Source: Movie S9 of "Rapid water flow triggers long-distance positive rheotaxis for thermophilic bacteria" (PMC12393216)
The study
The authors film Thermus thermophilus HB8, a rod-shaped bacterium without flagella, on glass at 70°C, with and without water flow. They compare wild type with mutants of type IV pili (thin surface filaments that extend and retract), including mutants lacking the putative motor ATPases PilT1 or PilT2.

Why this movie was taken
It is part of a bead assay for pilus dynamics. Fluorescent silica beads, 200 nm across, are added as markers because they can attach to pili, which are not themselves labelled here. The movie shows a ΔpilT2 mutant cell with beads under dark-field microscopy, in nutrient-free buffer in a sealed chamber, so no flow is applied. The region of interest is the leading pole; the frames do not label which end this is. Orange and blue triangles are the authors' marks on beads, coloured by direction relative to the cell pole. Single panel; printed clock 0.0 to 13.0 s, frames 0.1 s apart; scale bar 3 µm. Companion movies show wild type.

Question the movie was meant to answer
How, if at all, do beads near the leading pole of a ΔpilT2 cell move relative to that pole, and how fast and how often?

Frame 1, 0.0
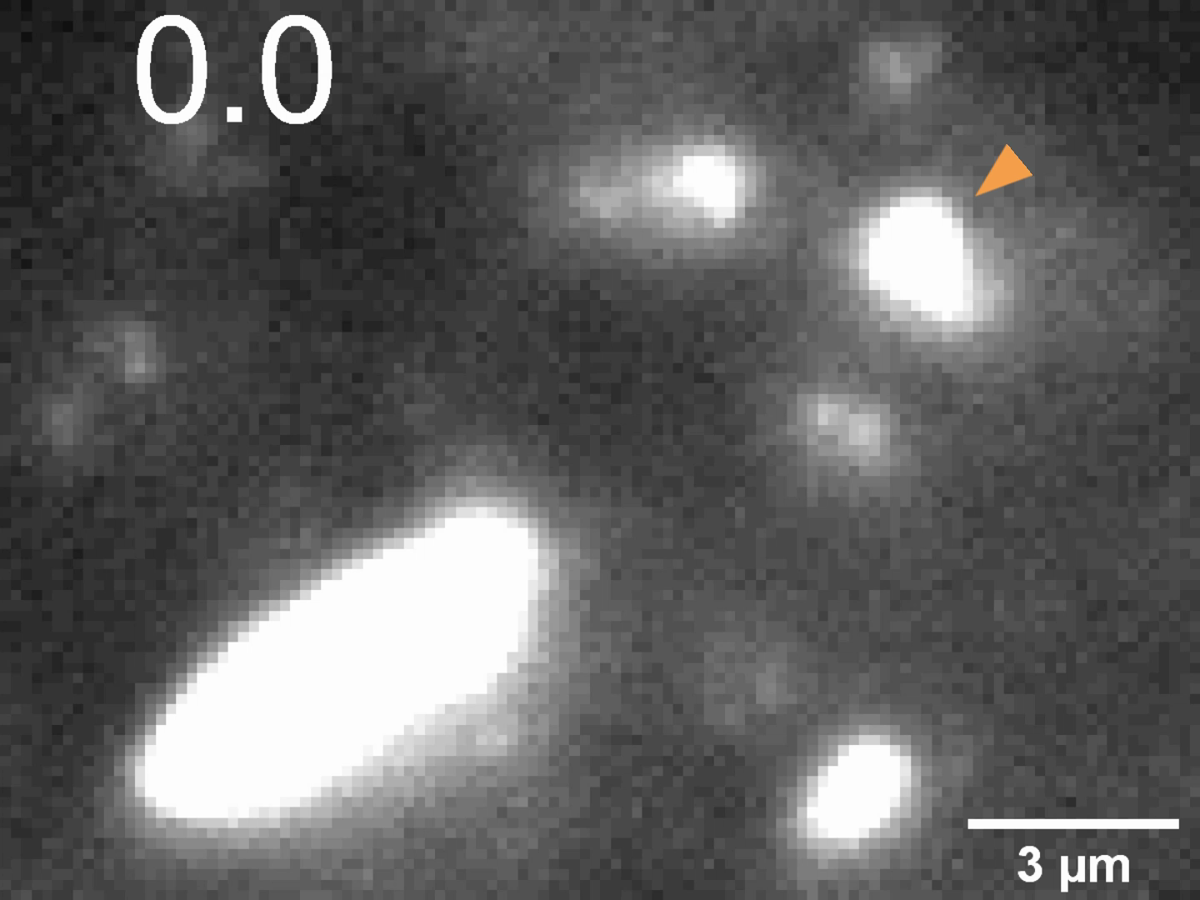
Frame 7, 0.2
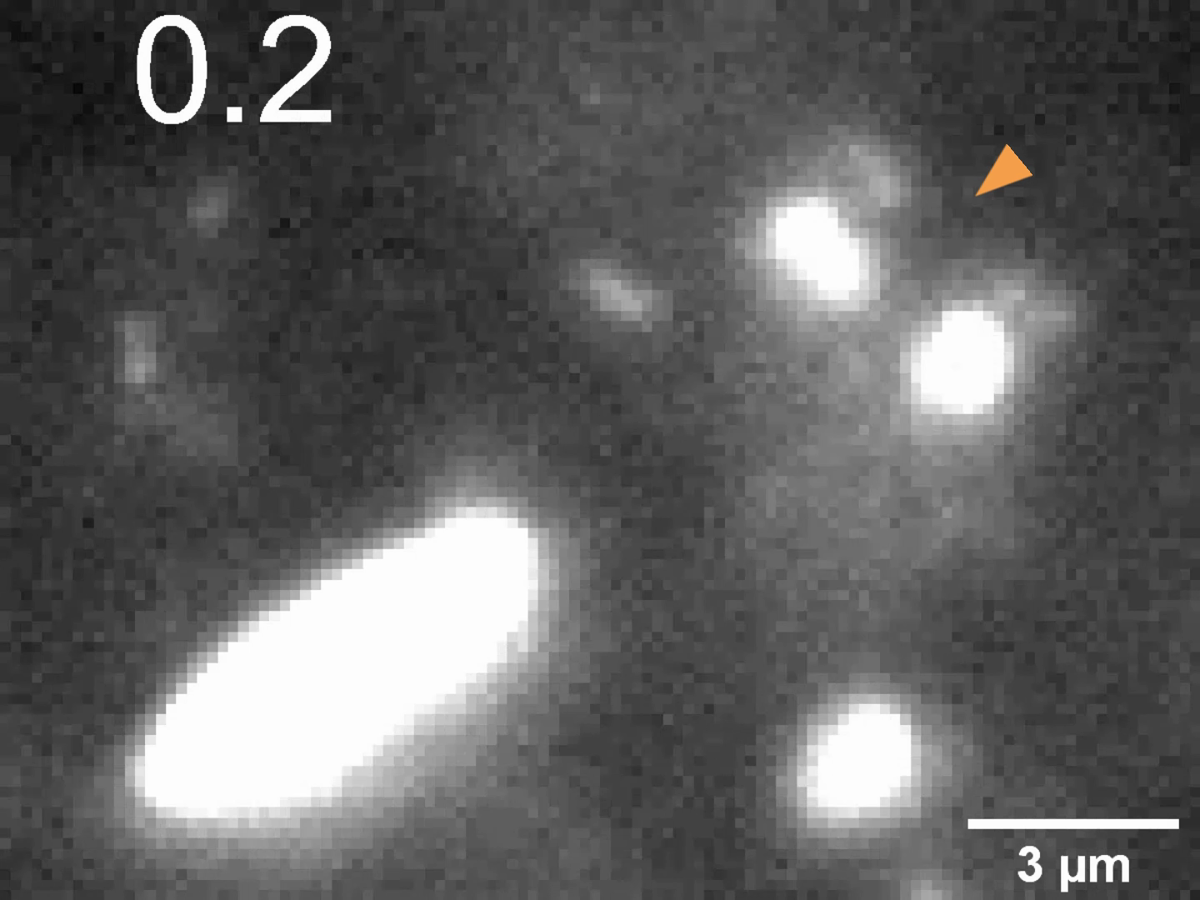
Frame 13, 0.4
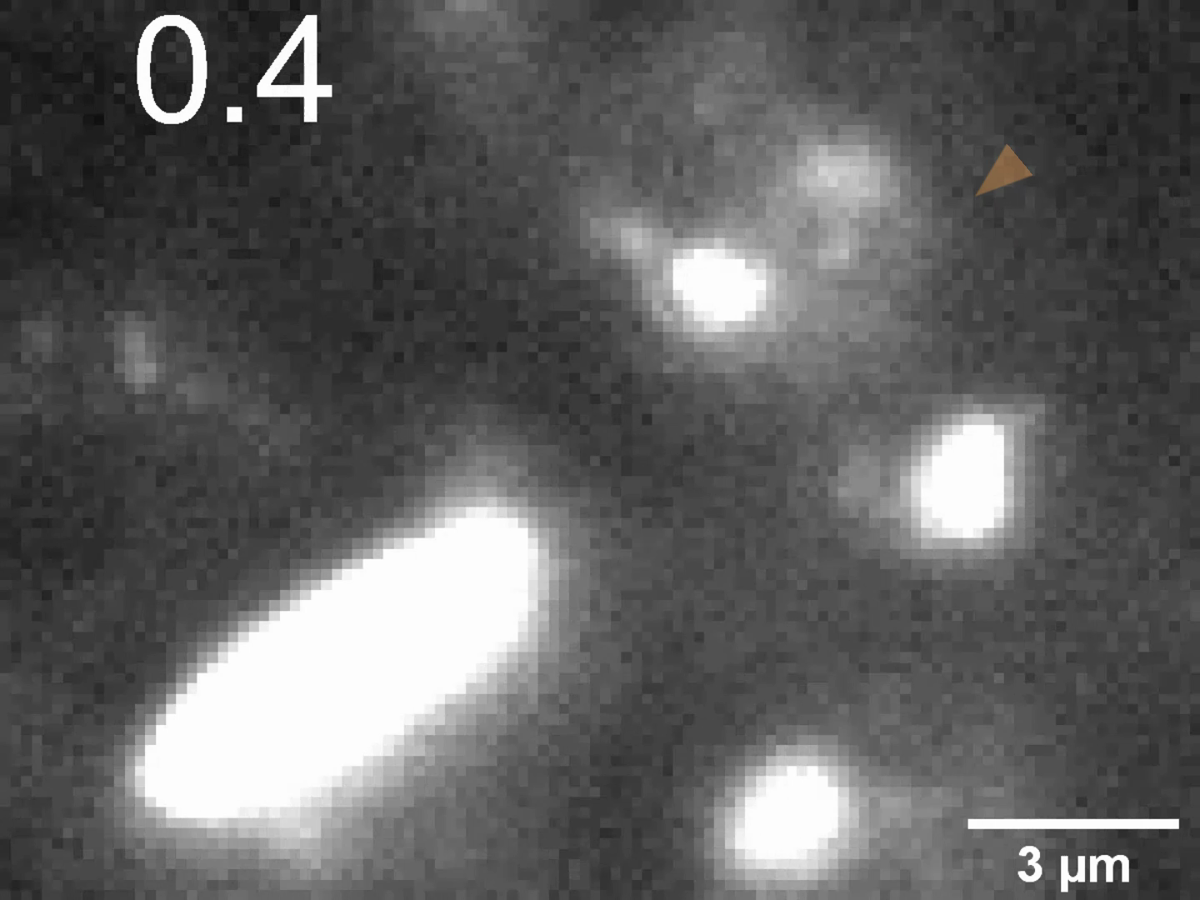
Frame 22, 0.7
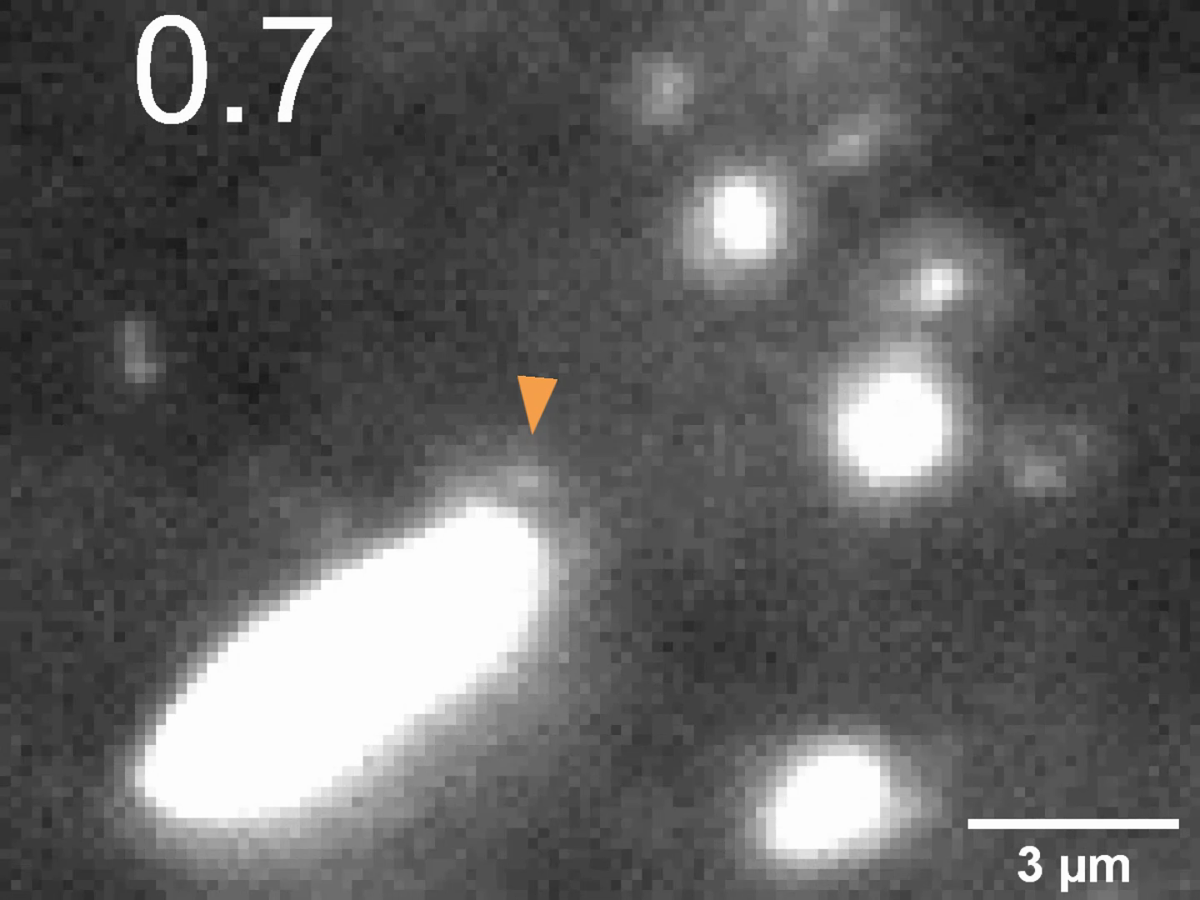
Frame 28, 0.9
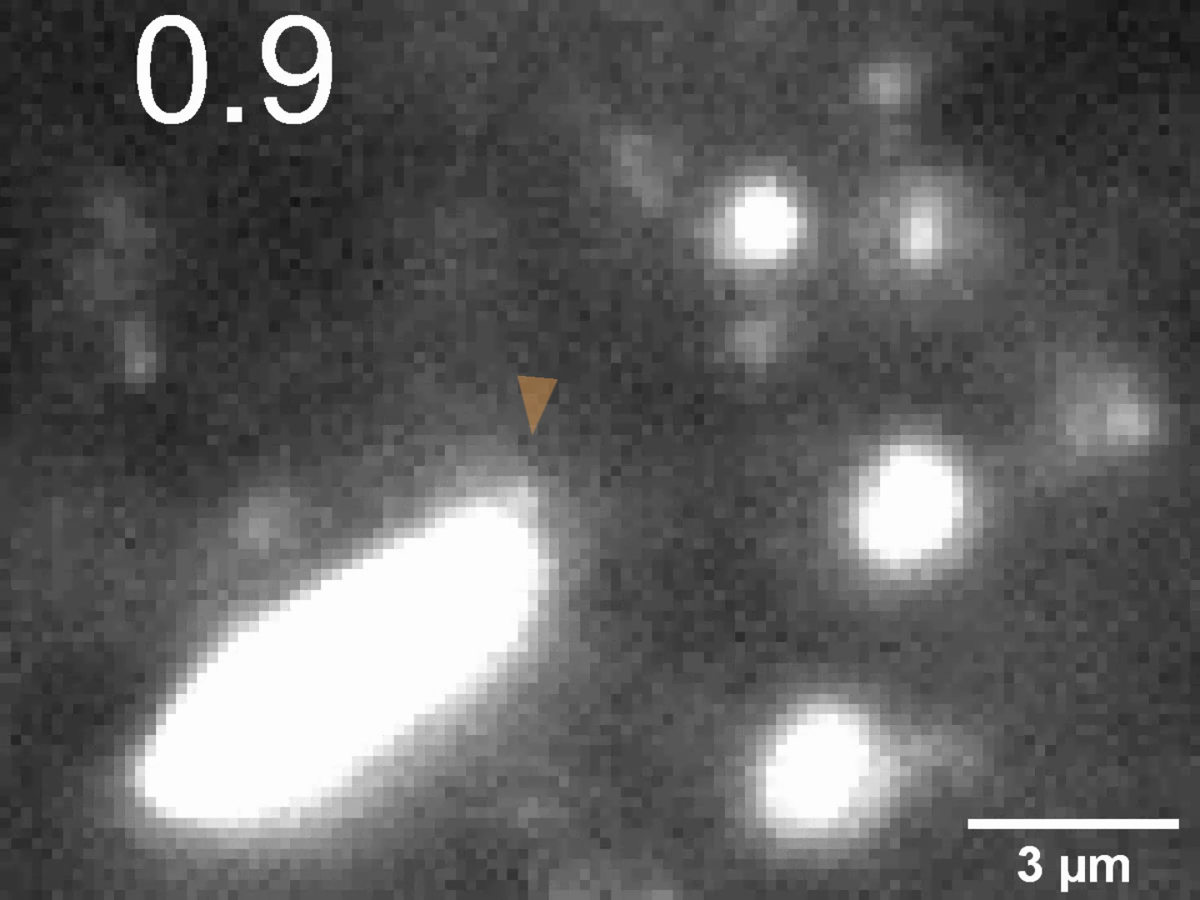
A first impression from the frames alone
Long-range, radially restrained approach of a bead without PilT2, from more than twice the reported mean pilus length. Seen: the bead closes about 4.4 µm in 2.4 s with no clear outward step. Its 0.1 s steps scatter about four times more sideways than toward the pole, while two neighbouring bright beads scatter about equally and do not approach overall, so shared flow is unlikely. Inference: the sideways scatter is close to that of a nearly free particle but the radial motion is held, as expected for a bead on a fairly stiff, shortening tether. Established: Thermus pili average about 3 µm (cited in the notes), so a tether near 7 µm would be exceptional. A strain lacking one putative retraction ATPase might grow unusually long pili because retraction starts later or runs slower. Alternatives are a bead linked through another bead or shed filament, or a chance track picked from several beads.

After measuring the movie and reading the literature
A long pilus probably reels in a bead
In one event in one cell lacking a pilus motor, a bead almost 7 µm from the cell pole swings widely sideways yet closes steadily on the pole, as if on a shortening pilus; the source paper marks this bead and already reports pili this long in the mutant.

Pili are invisible here; beads stuck to them report what they do. The two tests that would settle the matter, labelled pili and a pilin-null control, cannot be run on these files. The count is one long-range event in one ΔpilT2 cell.

That event is real. The marked bead closes from 6.9 to 2.3 µm in 2.6 s, scattering 0.13 µm per step along the line to the pole and 0.64 µm across it. Random directions for the same steps never gave that ratio in 200,000 draws. An automatic tracker agrees, with ratio 14.6, while 0 of 9 other freely moving segments in this movie and S8 exceed 2.7.

Several measurements weaken the tidy picture. The automatic track has 4 outward steps in 23, against 1 in 26 by hand. Past 2.6 s the bead rebounds by about 1 µm and the ratio falls to 5.7 by 3.1 s, before it merges with the pole near 4 s. The track cannot locate the anchor. One nearly stuck spot in S7 also scored high.

The first reader's control is half right: 1 of 2 neighbours scatters equally. The other is restrained near 5.4 µm for the first 2.1 s (ratio 7-8.5), then no longer. It may be tethered too. Shared flow remains unlikely.

In wild type, one hand-seeded bead in each of S7 and S8 shows ratios near 10, the S8 bead moving inward at 2.7 µm/s. These are 10-12 steps each and the automatic tracker missed both. They suggest that restraint is not peculiar to losing PilT2; neither starts as far out.

The best explanation is that this bead is drawn in by a retracting pilus or bundle (about 0.85). The motion is seen; the pilus, the anchor and any role of PilT2 are inferred. The sideways scatter is below that of a free 200 nm bead at 70°C, fitting a clump or drag near the glass.

The claim of exceptional length fails. The 3 µm average describes wild type. The source paper measured 4.5 ± 4.4 µm in ΔpilT2, shows pili over 8 µm (Fig. 3), plots wild-type beads to about 8.4 µm (Fig. 4), and marks this very bead. Supplementary figures were read as legends only. The nearest outside work, in a thermophilic cyanobacterium, shows the same bead behaviour confirmed with labelled pilin.

What is left is a number for the anisotropy, and a possible idle pilus beside a retracting one, seen once.

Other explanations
1) Chance track of a free bead: about 0.03. Isotropic null never matched the ratio; 0 of 9 other freely moving segments did. Selection by the authors is not modelled.
2) Shared flow or stage motion: about 0.01. Weak, mixed-sign step correlations.
3) Attachment through an unseen bead, shed filament or other sticky strand that is then drawn in: about 0.1. Looks the same in these data. No fixed link to bright neighbours: A-B 2.6-5.4 µm, A-C 2.7-7.7 µm.
4) Projection, the bead swinging out of the focal plane: about 0.01 for A, which stays compact and ends at the pole; plausible for C's dip to 3.9 µm (R against blob area -0.57).
5) Pili longer in ΔpilT2 because retraction starts later or is slower: a cause, not a competitor; compatible with the paper's averages, untested by one bead.

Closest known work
Nearest: PMC12393216 (source, opened): the same event marked, same assay, long pili and slower, rarer retraction in ΔpilT2; left over is only a number for the sideways/radial anisotropy. PMC9090330 (opened, passages): Thermosynechococcus vulcanus, 200 nm beads move to and from poles, bead accumulation lost in ΔpilB, confirmed by labelled pilin; another organism, no PilT2 mutant in the passages read. PMC12024867 (opened, passages): review, T. thermophilus pili average 3 µm, bead speeds 1 and 3 µm/s. Search listing only, not opened: PMC6762196, PMC6821130, PMC11960060.

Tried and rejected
Locating the anchor from tracks: region too broad. Following C for 8 s: leaves the field, identity uncertain after about 5 s. C's dips as defocus: suggestive only. S7 inward event at 9.4-9.8 s: too dim and short. Automatic tracking as an unbiased survey: recovers A, B and C but not the marked wild-type beads, picks up cell-edge fragments and near-stuck spots, and gives one false high ratio (10.7, S7), so no base rate for wild type is claimed. First script ran out of memory and was rerun.

